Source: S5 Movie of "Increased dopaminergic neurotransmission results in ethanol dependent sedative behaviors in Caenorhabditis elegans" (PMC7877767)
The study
The authors expose adult Caenorhabditis elegans to ethanol on agar plates without food and film how they crawl. They compare wild type with mutants of the dopamine pathway, including dop-2, which lacks a D2-like dopamine autoreceptor, and use a two-photon laser to ablate the PDE neurons, a pair of dopaminergic sensory neurons in the posterior half of the body.

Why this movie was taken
It is the mock-ablated control for the PDE ablation in dop-2 mutants. Ablations were done at the L2 stage and the animals assayed as young adults. This animal is a dop-2 mutant with PDE left intact, filmed at about 120 min on 400 mM ethanol. Single panel, transmitted light, no fluorescent marker; one worm on the agar surface. The methods state 10 frames per second for 1 min, but this file has about 230 frames, so its real duration is uncertain. No clock or scale bar is seen in the frames supplied; head and tail are not labelled.

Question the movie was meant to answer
How does a dop-2 mutant with intact PDE neurons move after 120 min on ethanol, and what are the body bends like in its anterior and posterior halves?

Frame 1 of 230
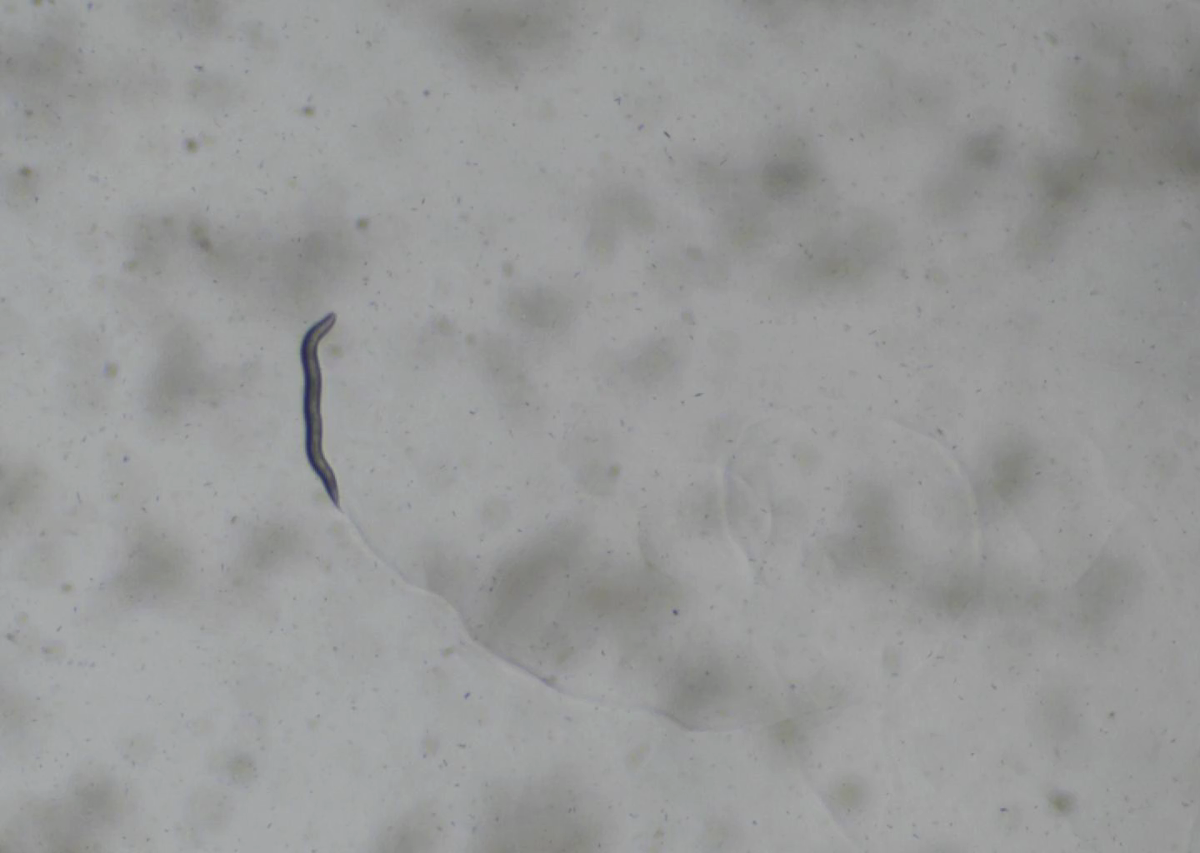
The animal is a young adult *C. elegans* lying on its side, as worms do on agar, so its dorsal and ventral body-wall muscles contract alternately to pass bends along the body. Cholinergic motor neurons excite one side while GABAergic neurons relax the other; during forward crawling the bend starts at the head and is relayed backward, partly by proprioception. Dopamine tunes this rhythm. Eight dopaminergic neurons (four CEP, two ADE, two PDE) sense touch and surface texture, and only the PDE pair has its cell bodies in the posterior half. DOP-2 is an autoreceptor thought to restrain dopamine release, so its loss probably lets release run higher. This mock-ablated mutant keeps PDE and shows what that state does to movement after two hours in ethanol, which generally depresses neuronal and muscle activity.

The worm is extended, with one clear bend behind the blunter end and a gentler one near the tapered end, while midbody is nearly straight. The agar groove joins the tapered end, so that is probably the tail and the worm arrived by crawling forward. The groove's shallow waves suggest flattened body bends on the way here; one still frame cannot show whether it is crawling now.

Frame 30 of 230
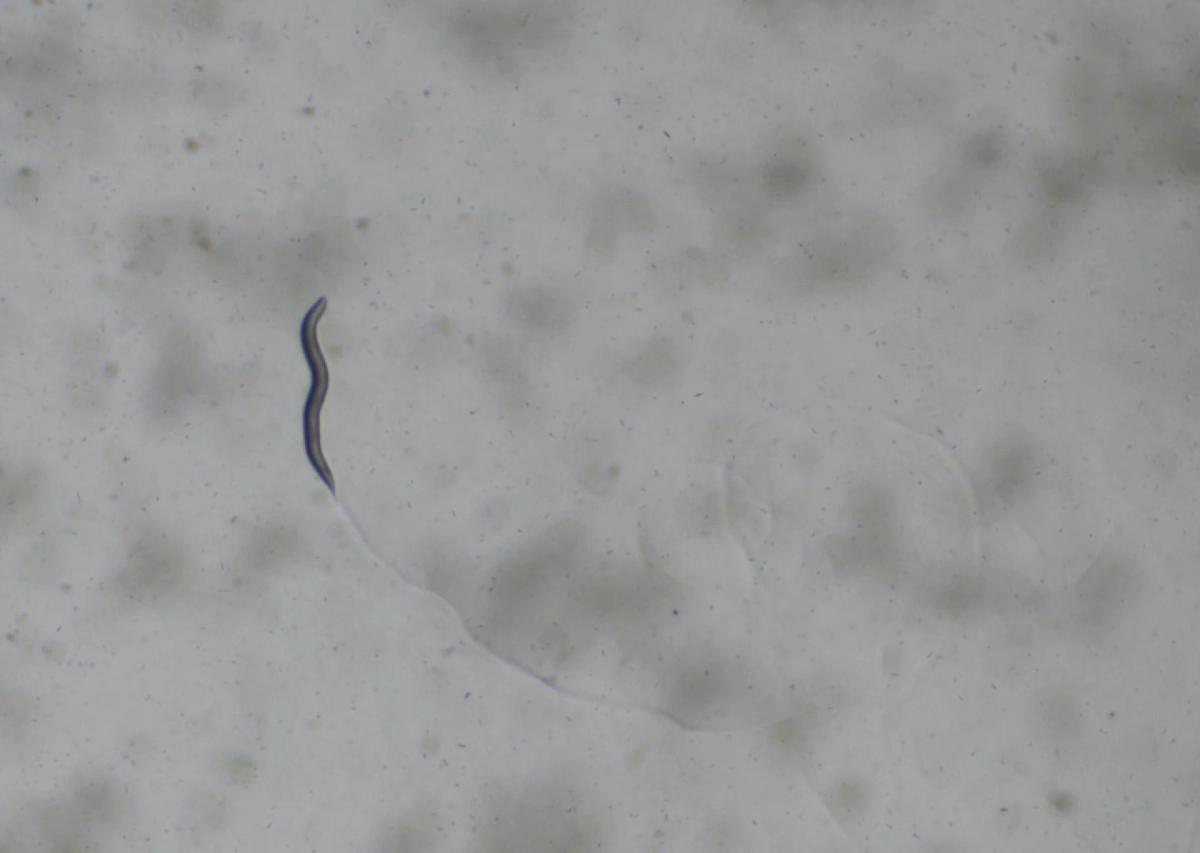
The worm is crawling forward, so its motor circuit can still generate and relay a rhythm after two hours in ethanol. The leading end swings to one side, then back, nearly a full cycle, and each bend passes backward into the midbody. This confirms that the blunter end is the head. The once nearly straight midbody now curves, as expected if motor neurons switch the contracting side in sequence along the body.

The rhythm yields little travel, because the tail advances only about a tenth of a body length along its groove. In efficient crawling, bends stay almost fixed on the agar while the body threads through them; here they slide backward. The bends are probably too shallow to push firmly against the surface, perhaps because muscle drive is weak. The posterior half bends more gently than the anterior, so the wave seems to weaken as it goes back. Without the ablated animal, none of this can be assigned to PDE dopamine.

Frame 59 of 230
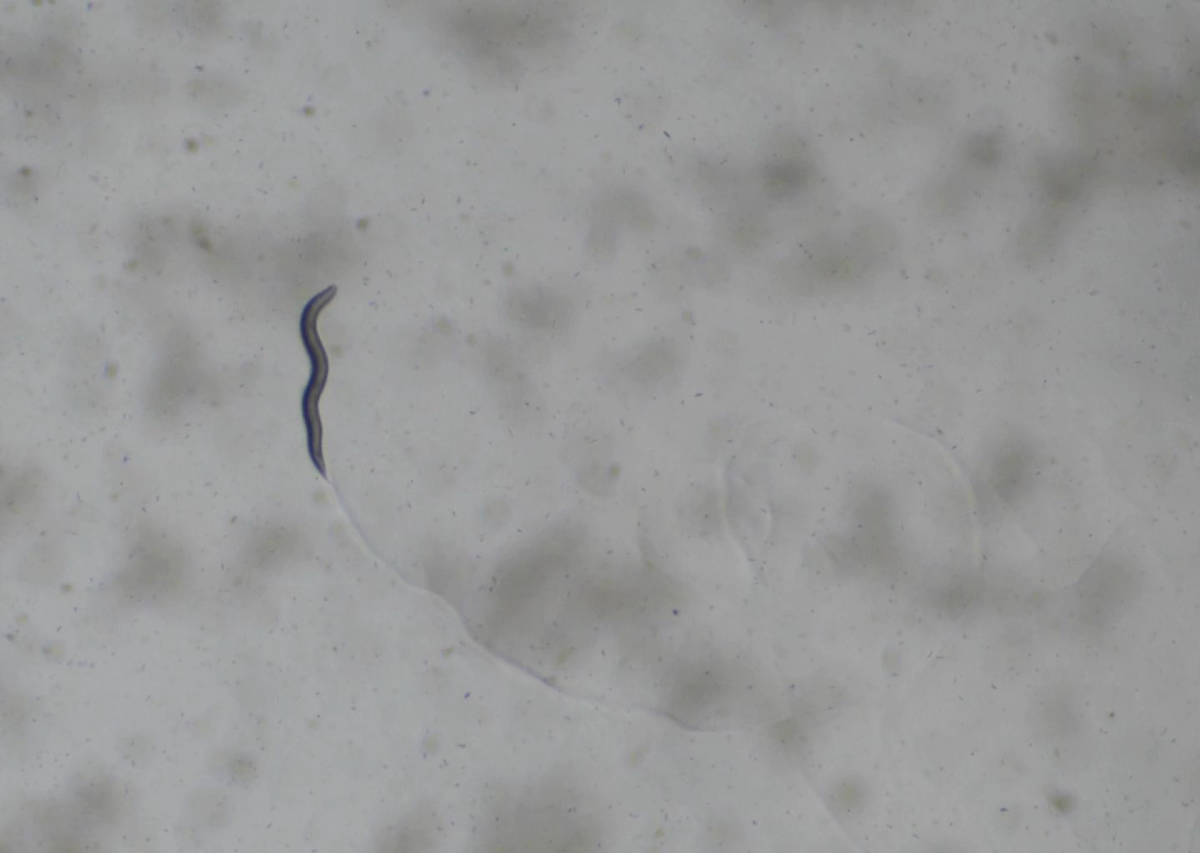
The head motor circuit completes another full swing, bending to one side and back in about the same number of frames as before, so the rhythm looks fairly regular. The neck bend formed at mid-cycle travels backward to midbody, and smaller curves pass through the front of the posterior half, which briefly lies almost straight before rippling again. A clearer curve stays just ahead of the tail, where the hind end follows the groove. Motor neurons and muscle there are therefore still responding, but the travelling wave is shallow once it passes midbody. Proprioceptive coupling could contribute: a weakly bent segment would give the segment behind it less stretch to respond to.

The tail again gains only about a tenth of a body length, while the neck bend slides back two to three times that far relative to the agar in half a cycle. This supports slippage, rather than a halted rhythm, as the cause of slow travel. The neck now bends more deeply than one cycle earlier, so muscle can contract harder than the shallow midbody suggests. A steering movement is another possibility.

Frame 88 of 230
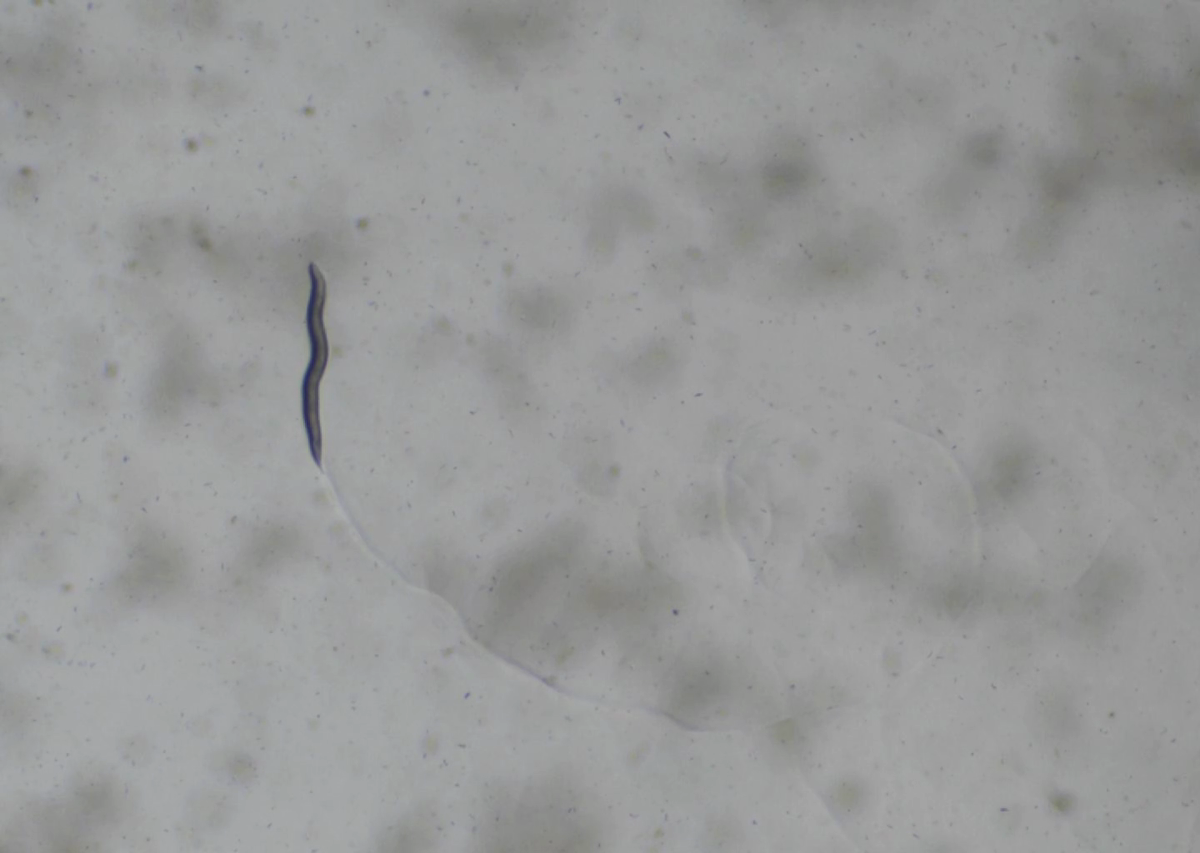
The head motor circuit keeps its pace, but its strokes have become uneven. The head swings over into a sharp hook by mid-interval, unbends, crosses only briefly and shallowly to the other side, and then tips back toward the hooked side. It never repeats the strong bend with which the interval began, and almost no neck bend forms from this weak stroke. Head muscles can clearly still contract hard, so the weak return stroke probably reflects variable motor drive or a steering correction more than muscle failure.

Both anterior bends still travel backward, so relay along the body persists. The old neck bend slides back about a third of a body length and flattens on its way through midbody, while the tail gains only about a sixteenth, less than before. The posterior half is almost straight during the hook, then takes up a broad, shallow curve as this bend arrives. This strengthens the case for slippage, although whether ethanol or excess dopamine flattens the wave cannot be told from this animal.

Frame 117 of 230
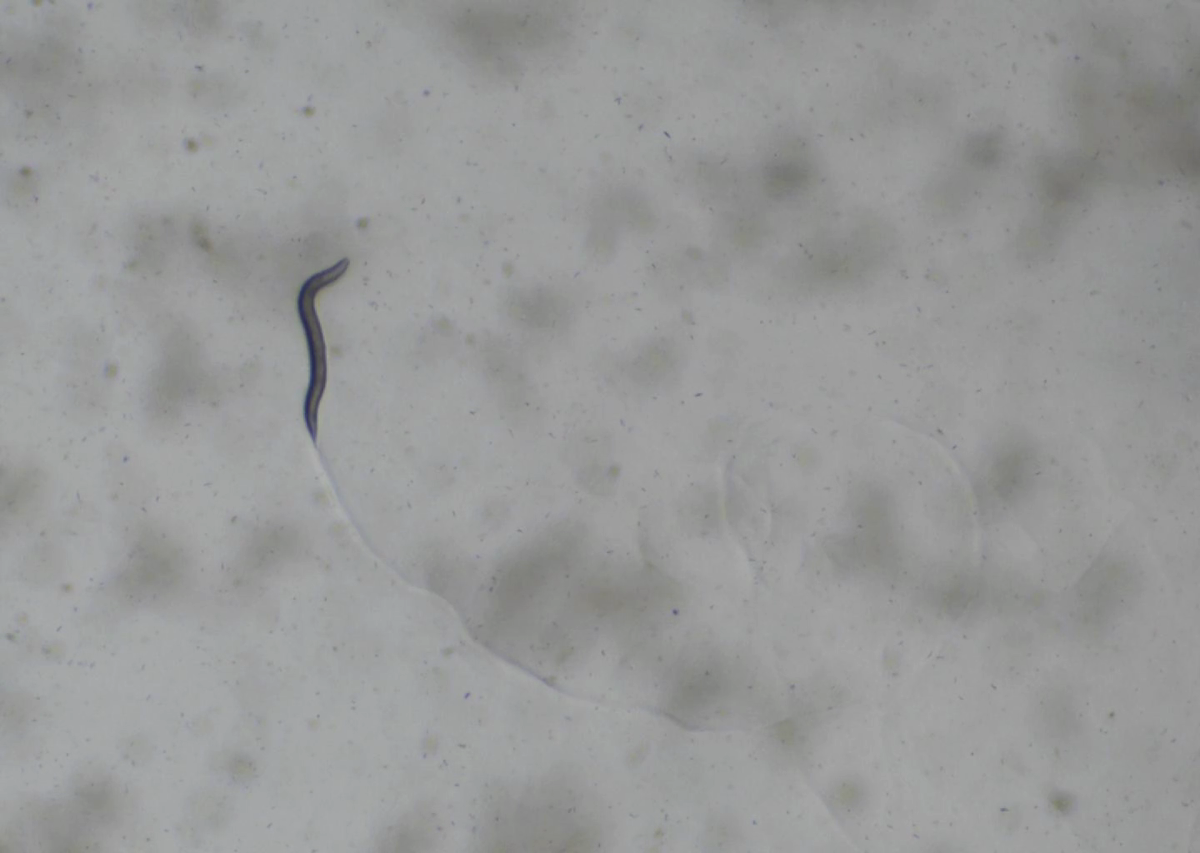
The head motor circuit now drives full strokes in both directions. The head hooks toward the side it was already tipped to, unbends and crosses quickly, then holds and deepens a strong bend to the other side. Muscle on that second side is therefore not failing; the weak return stroke in the last interval was temporary, which fits variable motor drive or steering.

The deeper bend also seems to improve traction. While the head lengthens out of it, the new neck bend stays almost fixed on the agar, and most of the tail's advance, about an eighth of a body length, comes in this phase. Slippage is thus intermittent, which my earlier notes made sound constant. The bend from the opening hook still slides back about a third of a body length and flattens toward midbody, so the posterior stays shallower. Weak relay or weak muscle drive could cause this; the movie cannot separate them.

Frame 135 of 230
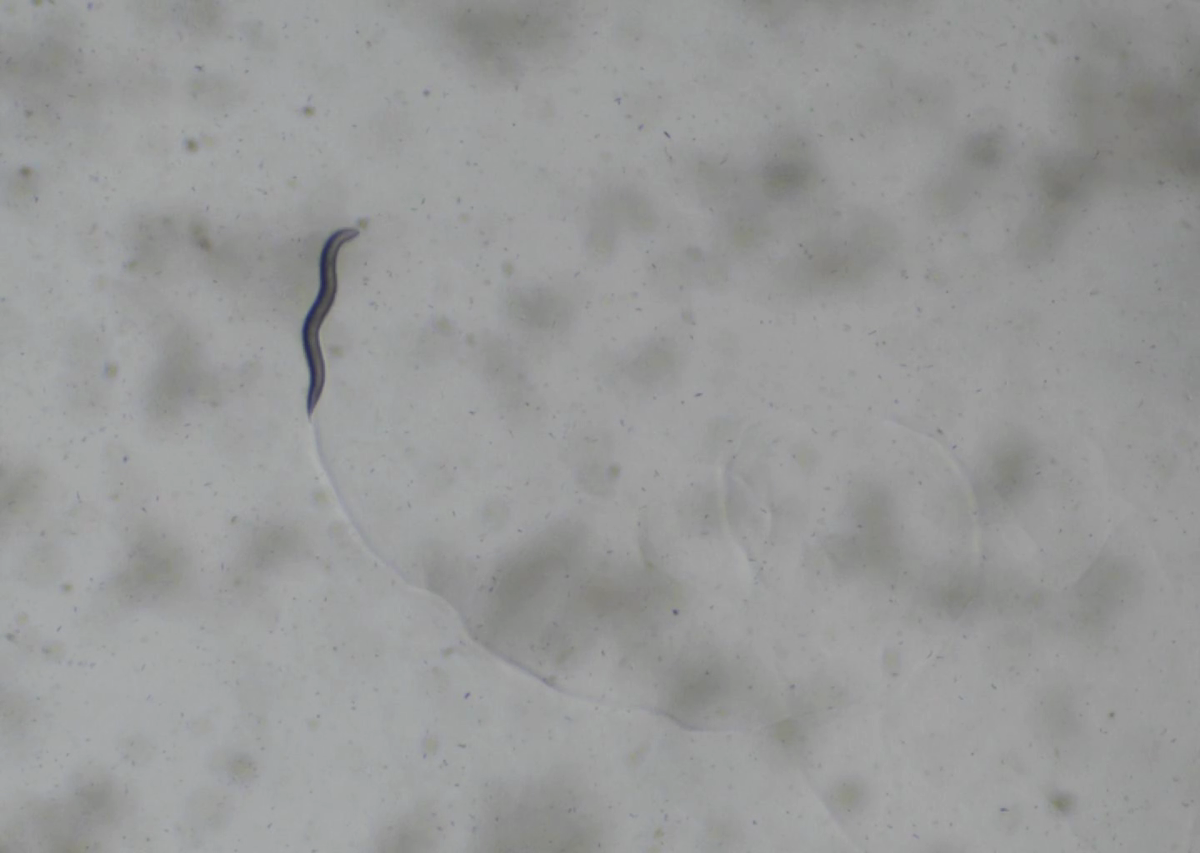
The motor circuit is now running a quicker forward wave than in the last, long cycle. The head unbends, crosses briefly but bends as deeply to the other side, then hooks back to roughly its starting posture. It looks modest only because the neck is still bent the opposite way. Head motor neurons are therefore switching sides promptly, and both sides now receive strong drive.

The strong neck bend travels to about midbody and remains distinct, although it flattens somewhat. With one opposite curve ahead of it and a shallower one behind, the worm takes a compact S-shape. This softens my repeated point that bends flatten toward midbody: posterior motor neurons and muscle can follow when the incoming bend is deep, although they still bend less than the anterior.

The tail advances steadily by about an eighth of a body length, as far as in the previous, longer interval. The bend slides back only slightly farther, so some slip persists. Better traction from sustained bends probably explains the gain, together with the quicker switching.

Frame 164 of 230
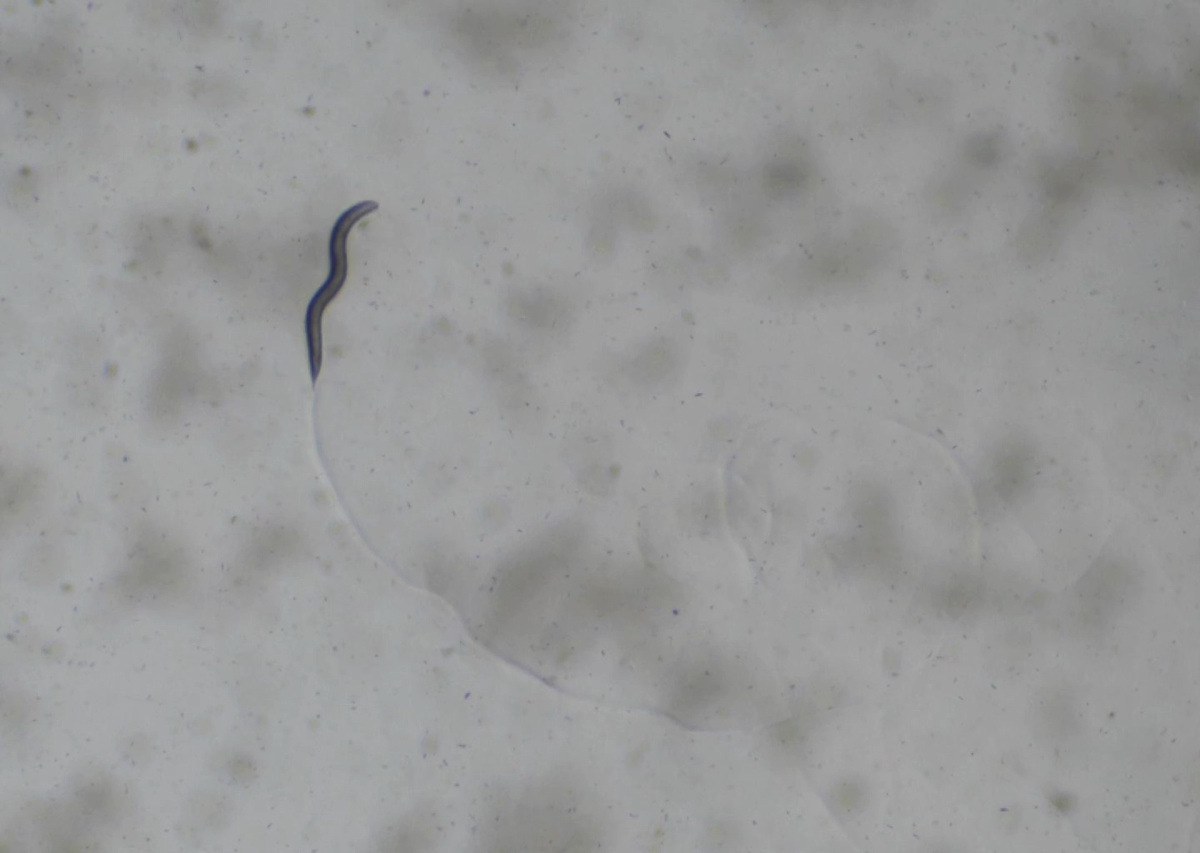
The head motor circuit completes about one more full cycle at nearly the same pace, with strong strokes to both sides. The head first deepens its hook, then unbends, bends as hard to the other side and hooks back to nearly its starting posture. Its opposite stroke points less far from the body line only because the neck behind it is still bent the other way, so there is no sign here of one-sided head muscle drive.

The opening neck bend travels past midbody into the posterior half and stays distinct, with an opposite curve following it. Posterior motor neurons and muscle can therefore still sustain a deep bend. The earlier midbody curve, however, runs out toward the tail and leaves the hind region almost straight for a while, so posterior bending rises and falls with each incoming wave.

The tail advances steadily by about a sixth of a body length, while the bend still slides back about a third relative to the agar. The wave is thus well relayed but slips, perhaps because its bends grip the agar poorly.

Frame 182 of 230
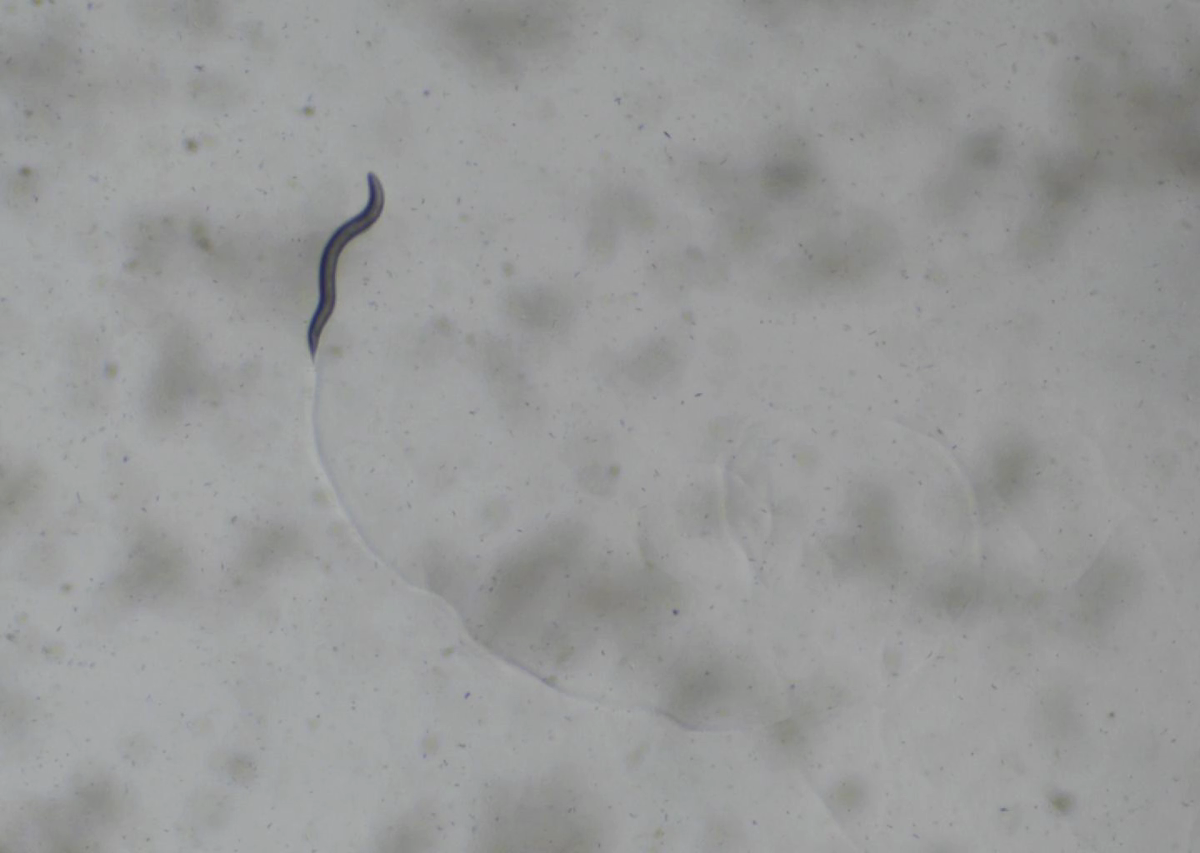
The head motor circuit carries one long, strong stroke across to the opposite side. The head first sharpens its existing hook, then unbends, crosses the midline and holds the new bend, easing partly once before deepening again. This half cycle lasts about half as long again as the recent ones but is no deeper, so the circuit varies how long it drives a side more than how hard. Stroke-to-stroke variation or steering could both do this.

The neck bend passes back into the anterior midbody and stays distinct. The bend that had reached the posterior half runs on to the tail without losing its depth, and the opposite curve follows it before flattening near the end. Hind motor neurons and muscle are therefore bending more strongly than in any earlier interval, although still less than the anterior. The frame reached at the end, with only a gentle hind curve, catches the gap between these waves. The tail advances about an eighth of a body length, and the posterior bends slip back about as far.

